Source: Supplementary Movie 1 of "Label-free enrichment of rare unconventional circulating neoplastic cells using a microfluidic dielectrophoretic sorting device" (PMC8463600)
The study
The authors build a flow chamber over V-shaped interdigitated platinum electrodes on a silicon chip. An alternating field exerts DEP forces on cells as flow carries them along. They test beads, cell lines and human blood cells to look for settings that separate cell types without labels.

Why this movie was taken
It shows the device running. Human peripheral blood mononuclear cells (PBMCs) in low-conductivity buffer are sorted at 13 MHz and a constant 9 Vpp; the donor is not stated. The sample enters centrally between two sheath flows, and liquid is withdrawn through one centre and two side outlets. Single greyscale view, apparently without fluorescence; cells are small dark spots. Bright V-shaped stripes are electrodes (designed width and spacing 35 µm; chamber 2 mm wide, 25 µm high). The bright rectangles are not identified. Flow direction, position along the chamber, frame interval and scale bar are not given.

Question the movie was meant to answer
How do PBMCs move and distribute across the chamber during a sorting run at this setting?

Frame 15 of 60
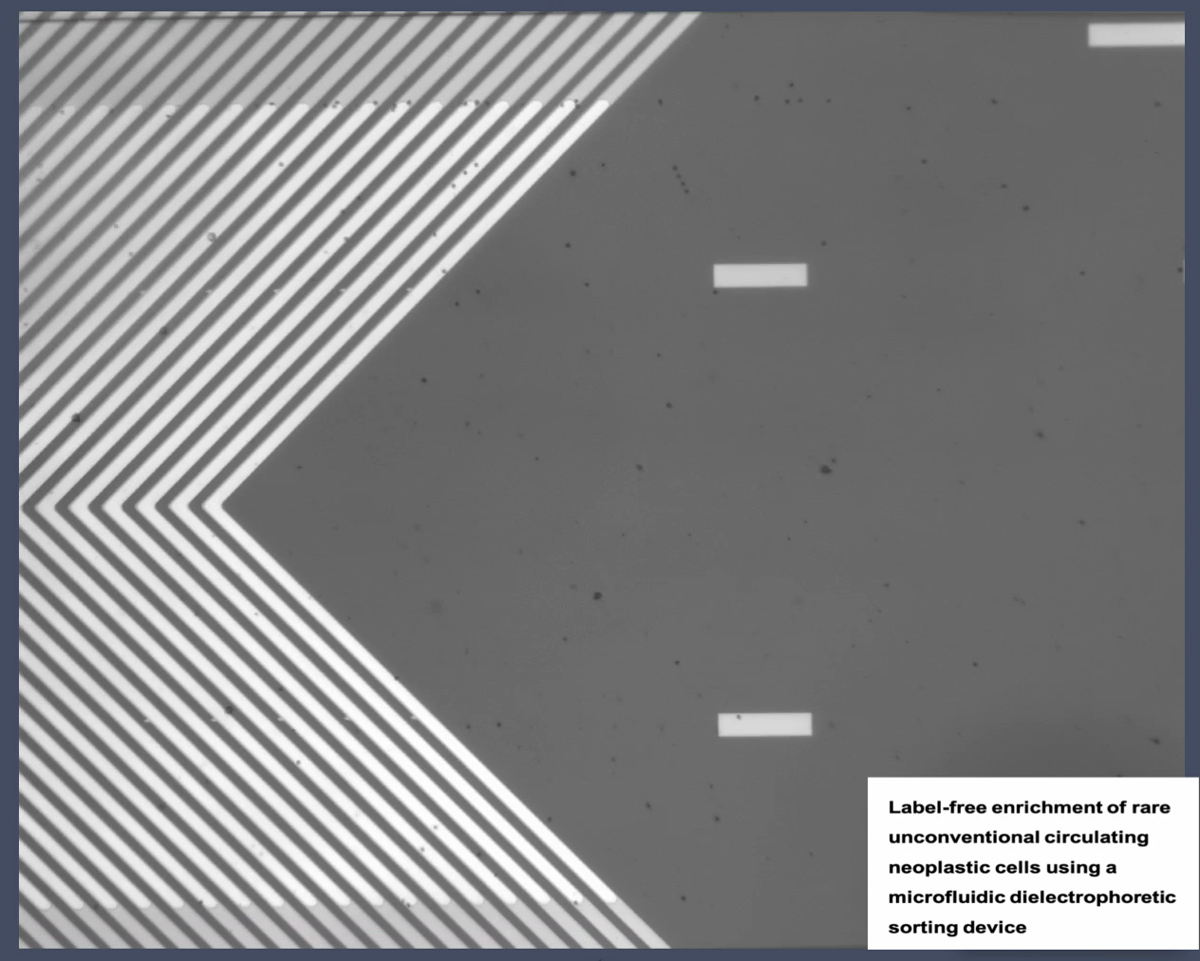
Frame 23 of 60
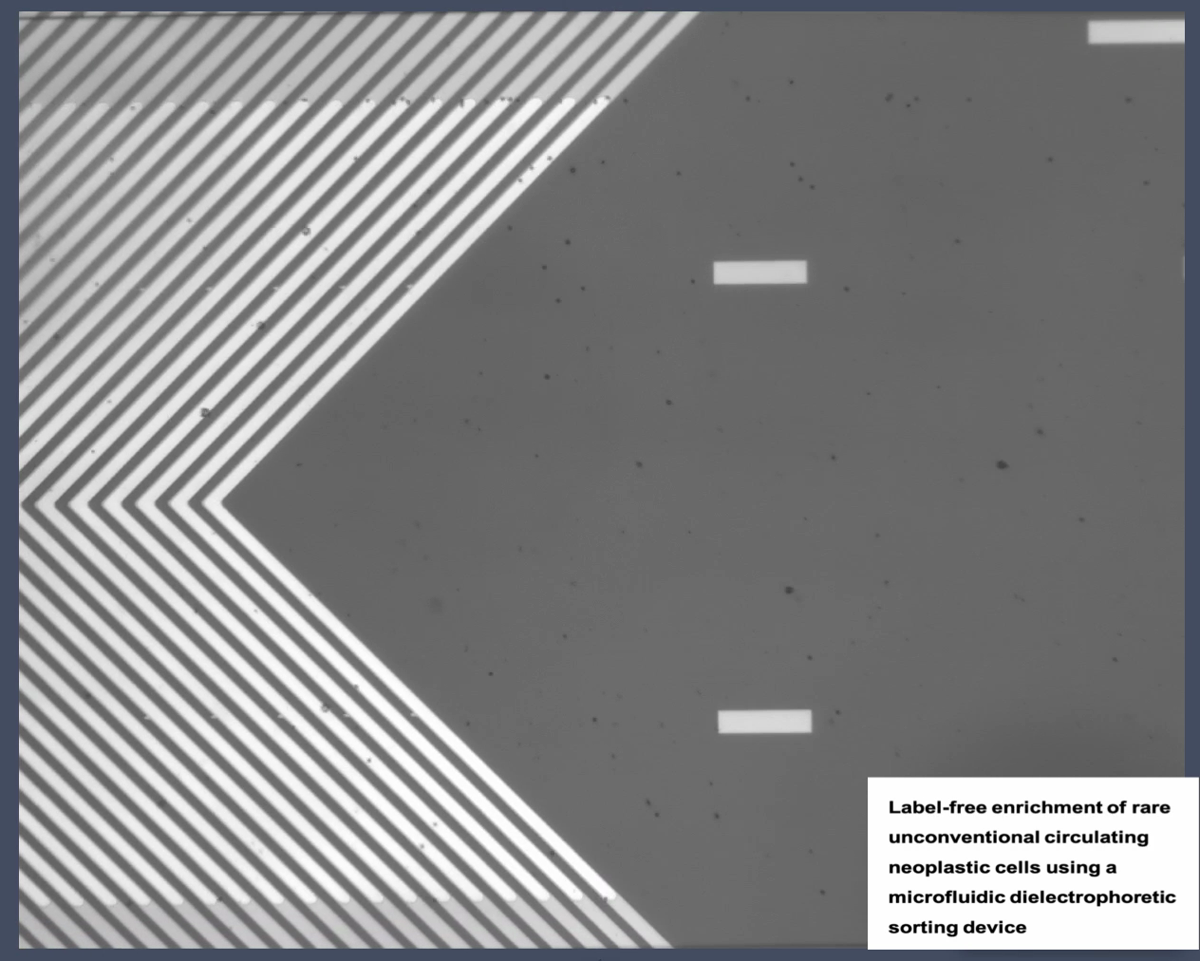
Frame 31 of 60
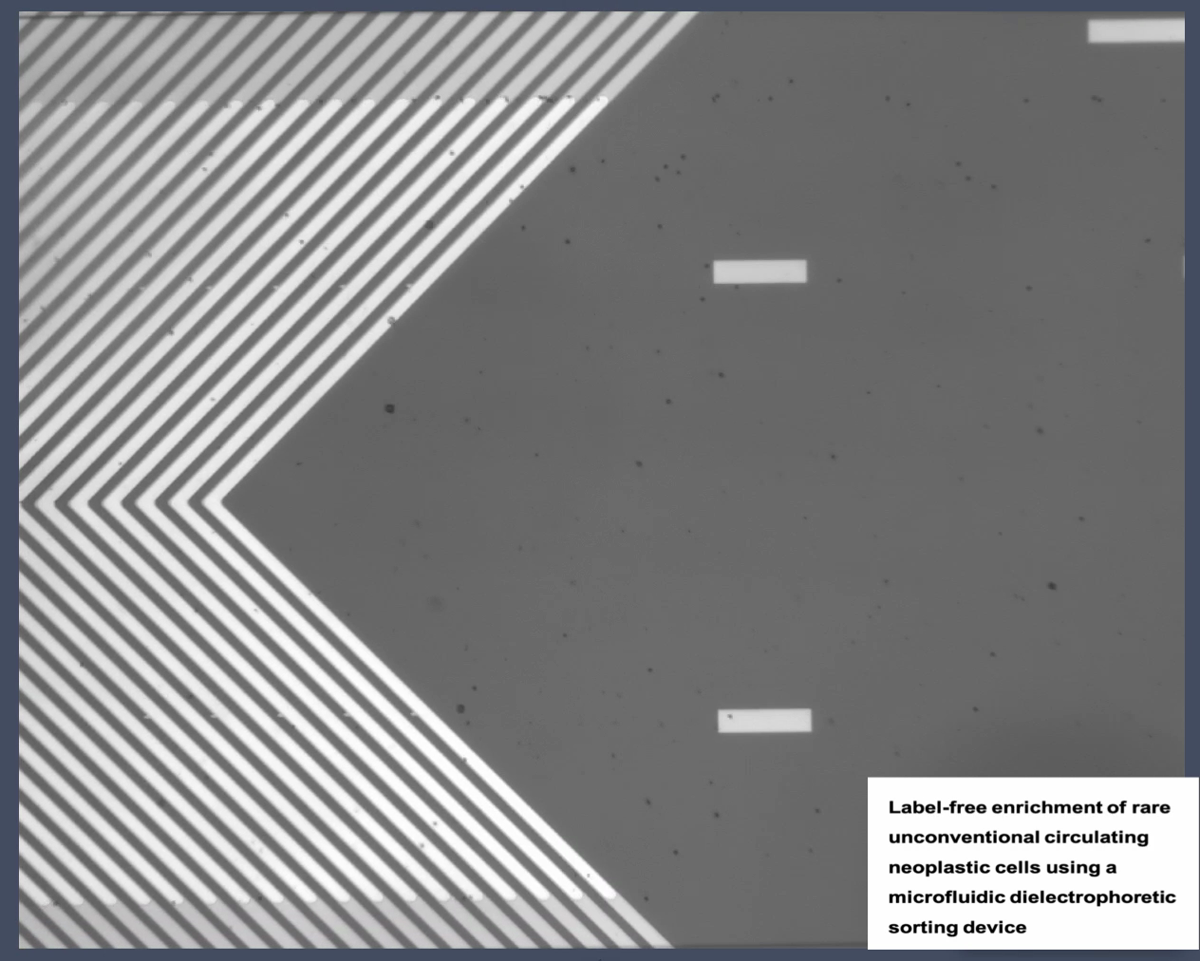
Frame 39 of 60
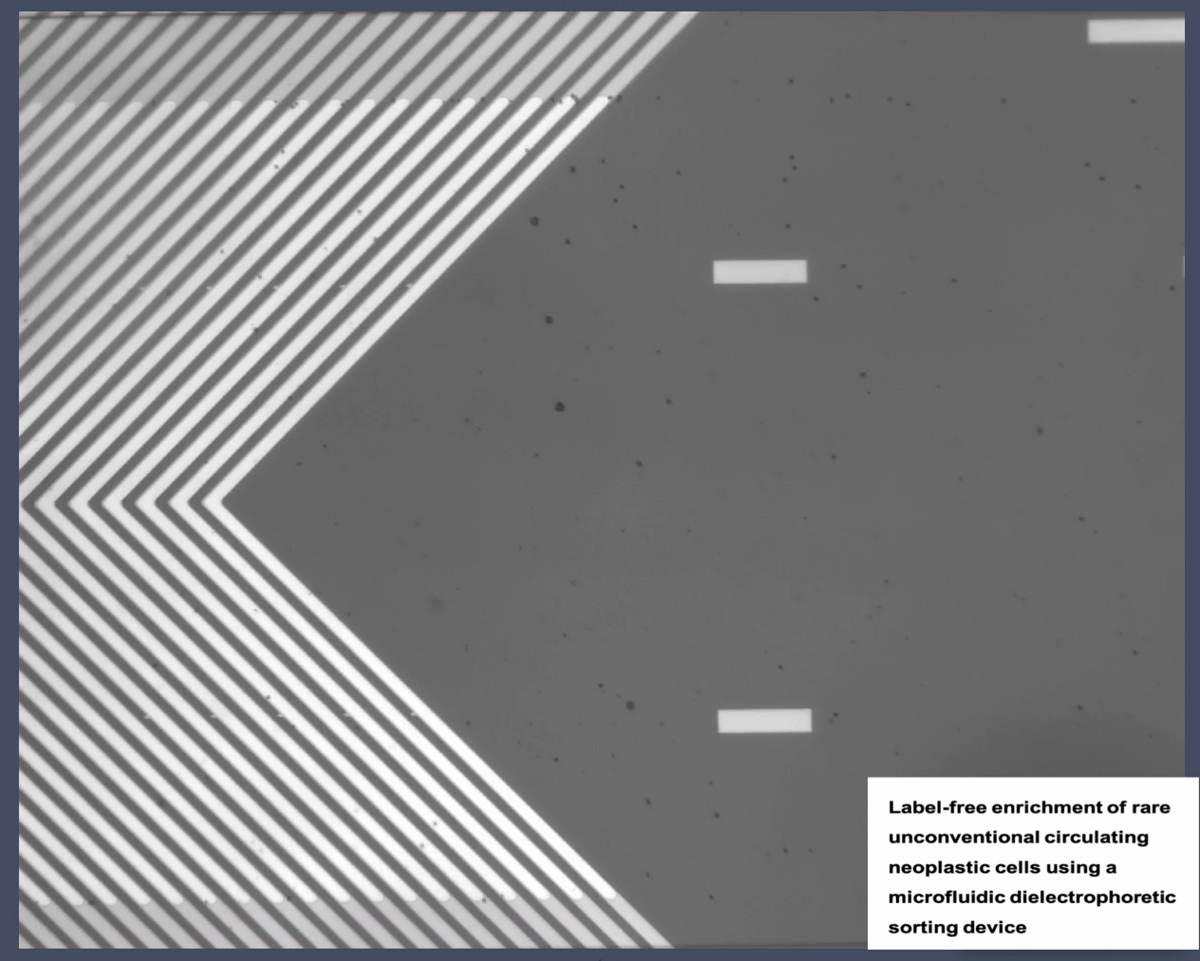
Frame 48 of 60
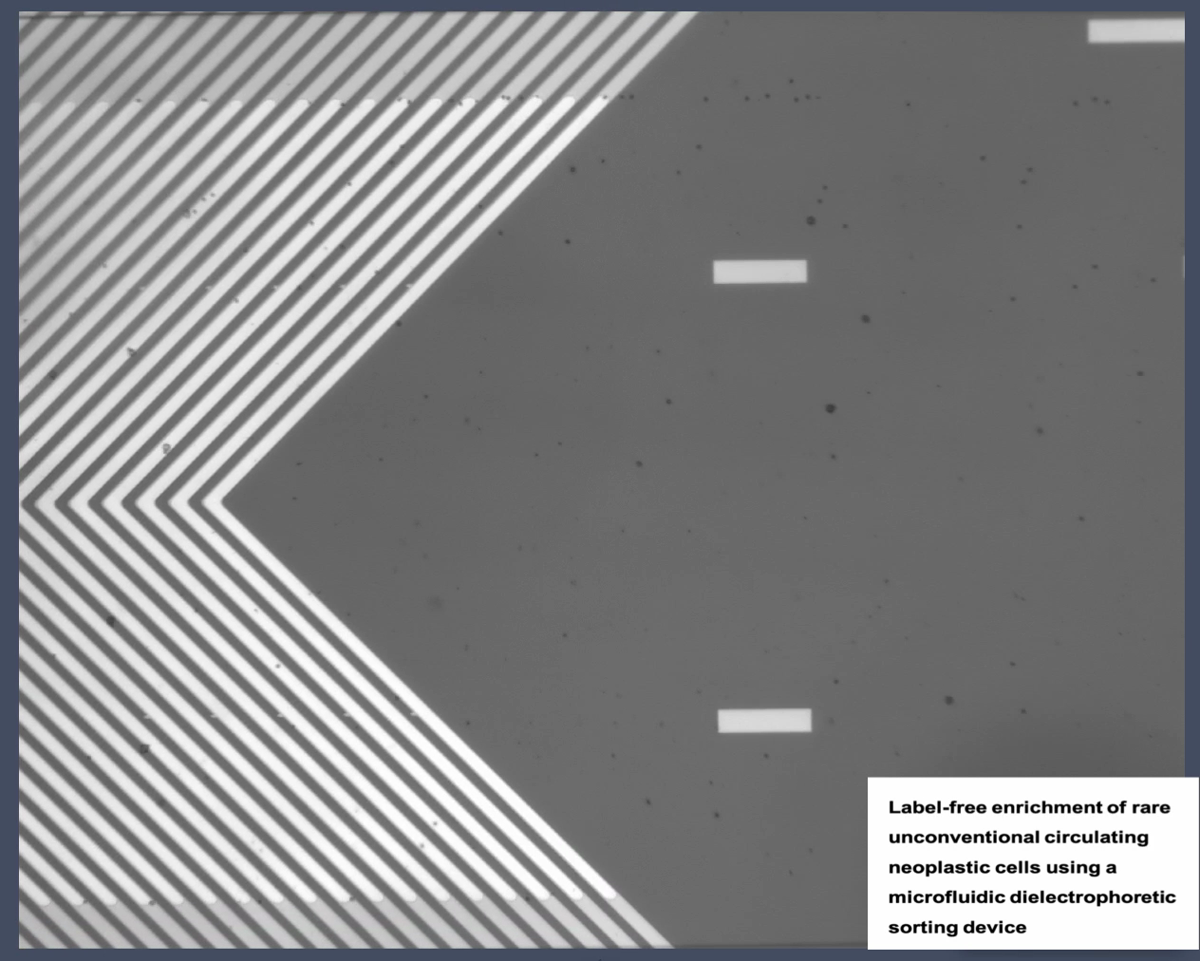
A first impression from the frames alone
Large bodies keep to the inner chamber while small cells line the walls, the reverse of simple size-based deflection. Seen: large bodies repeatedly leave the array across the sparsely populated inner chamber, outrun small cells over the electrodes, and drift outward less consistently than small cells. Established: DEP force scales roughly with volume and drag with radius, so larger bodies of similar polarisability should be steered more. Inference: they may be weakly polarisable (clumps, debris or cells with leaky membranes), or they may pass too high and fast to be steered much. If their polarisability is low, the device could separate by membrane and cytoplasm state rather than by size.

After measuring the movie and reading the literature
Large cells are displaced less in this sorter
In one movie of an electrical cell sorter, 13 of 13 round bodies about twice the width of ordinary blood cells were still inside the outer rows where many ordinary cells collect, although those that could be followed were slowed and pushed sideways too; why they lag, and what they are, is untested.

This rests on one movie without a field-off run, an upstream view or a stain, so cause and identity are untested.

Blood cells enter this chamber in a central stream and are pulled sideways by slanted electrodes. The first reader noticed that large dark bodies stay nearer the middle than small cells and suggested weak polarisation.

The position difference is seen. There are two clear size classes, about 19 and 9.5 µm (scale inferred). None of 13 large bodies lay in the outer rows. Small cells did so in 8 of 30 to 27 of 64 per frame; this contrast alone is modest, with p from 0.003 to 0.08. The stronger contrast is near the midline: 5 of 13 large bodies against at most one small cell per frame. The outer rows mark the electrode ends, 150 µm short of the walls, and clusters there resolve into small cells in the frames viewed.

The described behaviour is half right. Large bodies outrun small cells by about 1.3 times over electrodes. They do not drift less consistently: 10 of 10 large tracks over the array move outward, against 39 of 42 small. At the same distance from the midline the two classes cannot be told apart in outward slope or speed. That comparison probably favours large bodies, since the quickest small cells have already reached the edge.

All four large bodies followed for several intervals on both sides of the last electrode speed up beyond it, as small cells do. So those bodies appear to respond to the field. One of them slowed less than the rest.

My preferred account, at 0.5, is geometric. A body filling three-quarters of the channel height rides in faster fluid, away from the floor electrodes. My rough estimate says it should still move sideways 1.9-2.5 times as fast as a small cell. It did not. Wall drag could explain that, but so could lower polarisability, at 0.35. The paper reports CD14+ and CD19+ cells less depleted than CD3+ cells at 13 MHz.

Large bodies are about a tenth of estimated flux, surprising when PBMCs measure 8-9 µm. Spiked hybrid tumour cells were run at this setting, but the movie is described as PBMCs.

The paper already says sorting need not follow size; what is added is tracking of a few bodies. In a similarly shallow slanted-electrode channel, larger beads were moved more. This is a modest new case of a known kind.

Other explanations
(1) Lower polarisability of the large class, without needing geometry: 0.35; can coexist. FOR: lateral speed below the size estimate; body y=414 slowed least; at 13 MHz, 8 Vpp, depletion about 90% CD3+, 54% CD14+, 40% CD19+ (Fig 2a). AGAINST: all large bodies tested slow and drift outward; Fig 2a does not track size. Test needed: electrorotation or crossover by size; not possible here.
(2) Identity, compatible with either cause: cultured cells such as spiked B16Mphi hybrids, 0.3. FOR: about 11% of estimated flux; PBMCs in Fig 3b are about 8-9 µm; spiked runs included 13 MHz, 9 Vpp. AGAINST: movie described as PBMCs only; the paper calls cell lines close in size to PBMCs. Test needed: stain.
(3) Clumps, debris or leaky cells, 0.1. AGAINST: viewed bodies have mostly single rounded outlines, slow over electrodes, and viability after sorting is above 95% for the cell line tested (Supplementary Fig 2). FOR: one or two carry attached small cells.
(4) Large bodies entered nearer the midline, 0.05: untested, no upstream view. 8 of 13 lie outside ±117 px, the width of the 0.5 mm inlet.
(5) Tracking or compression artefact, <0.03.

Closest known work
Nearest: PMC8463600 (source, opened), same device; class-dependent depletion at 13 MHz and size-independent sorting already stated. New here: only the per-body position, speed and drift of 13 large bodies in one movie.
PMC7366698 (opened passages): slanted planar electrodes, 25 µm channel among those tested, 5-20 µm beads; larger particles manipulated more. Differs: negative DEP, beads; opposite size order.
PMC6853802 (opened passages): chevron array, 35 µm width and gap, positive DEP; separates neural stem cells by capacitance, not size. Differs: no large-small comparison in the passages read.
PMC3980488 (opened passages): review; response depends on radius and membrane folding, leaky membranes can abolish the force. States the first reader's principle.

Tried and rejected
Clumps as the general explanation: not supported by close views. No response to the field: against it, 4 of 4 bodies speed up past the last electrode, though without a field-off run. 'Less consistent drift': not supported. Large bodies hidden in edge rows: four frames of the upper row show small-cell clusters. Repeat counting: redone on single frames; edge-row result weakens (p up to 0.08), midline result holds. Image tilt: edge-row slope -0.001. Dropping four small tracks with near-zero drift did not change the size result.

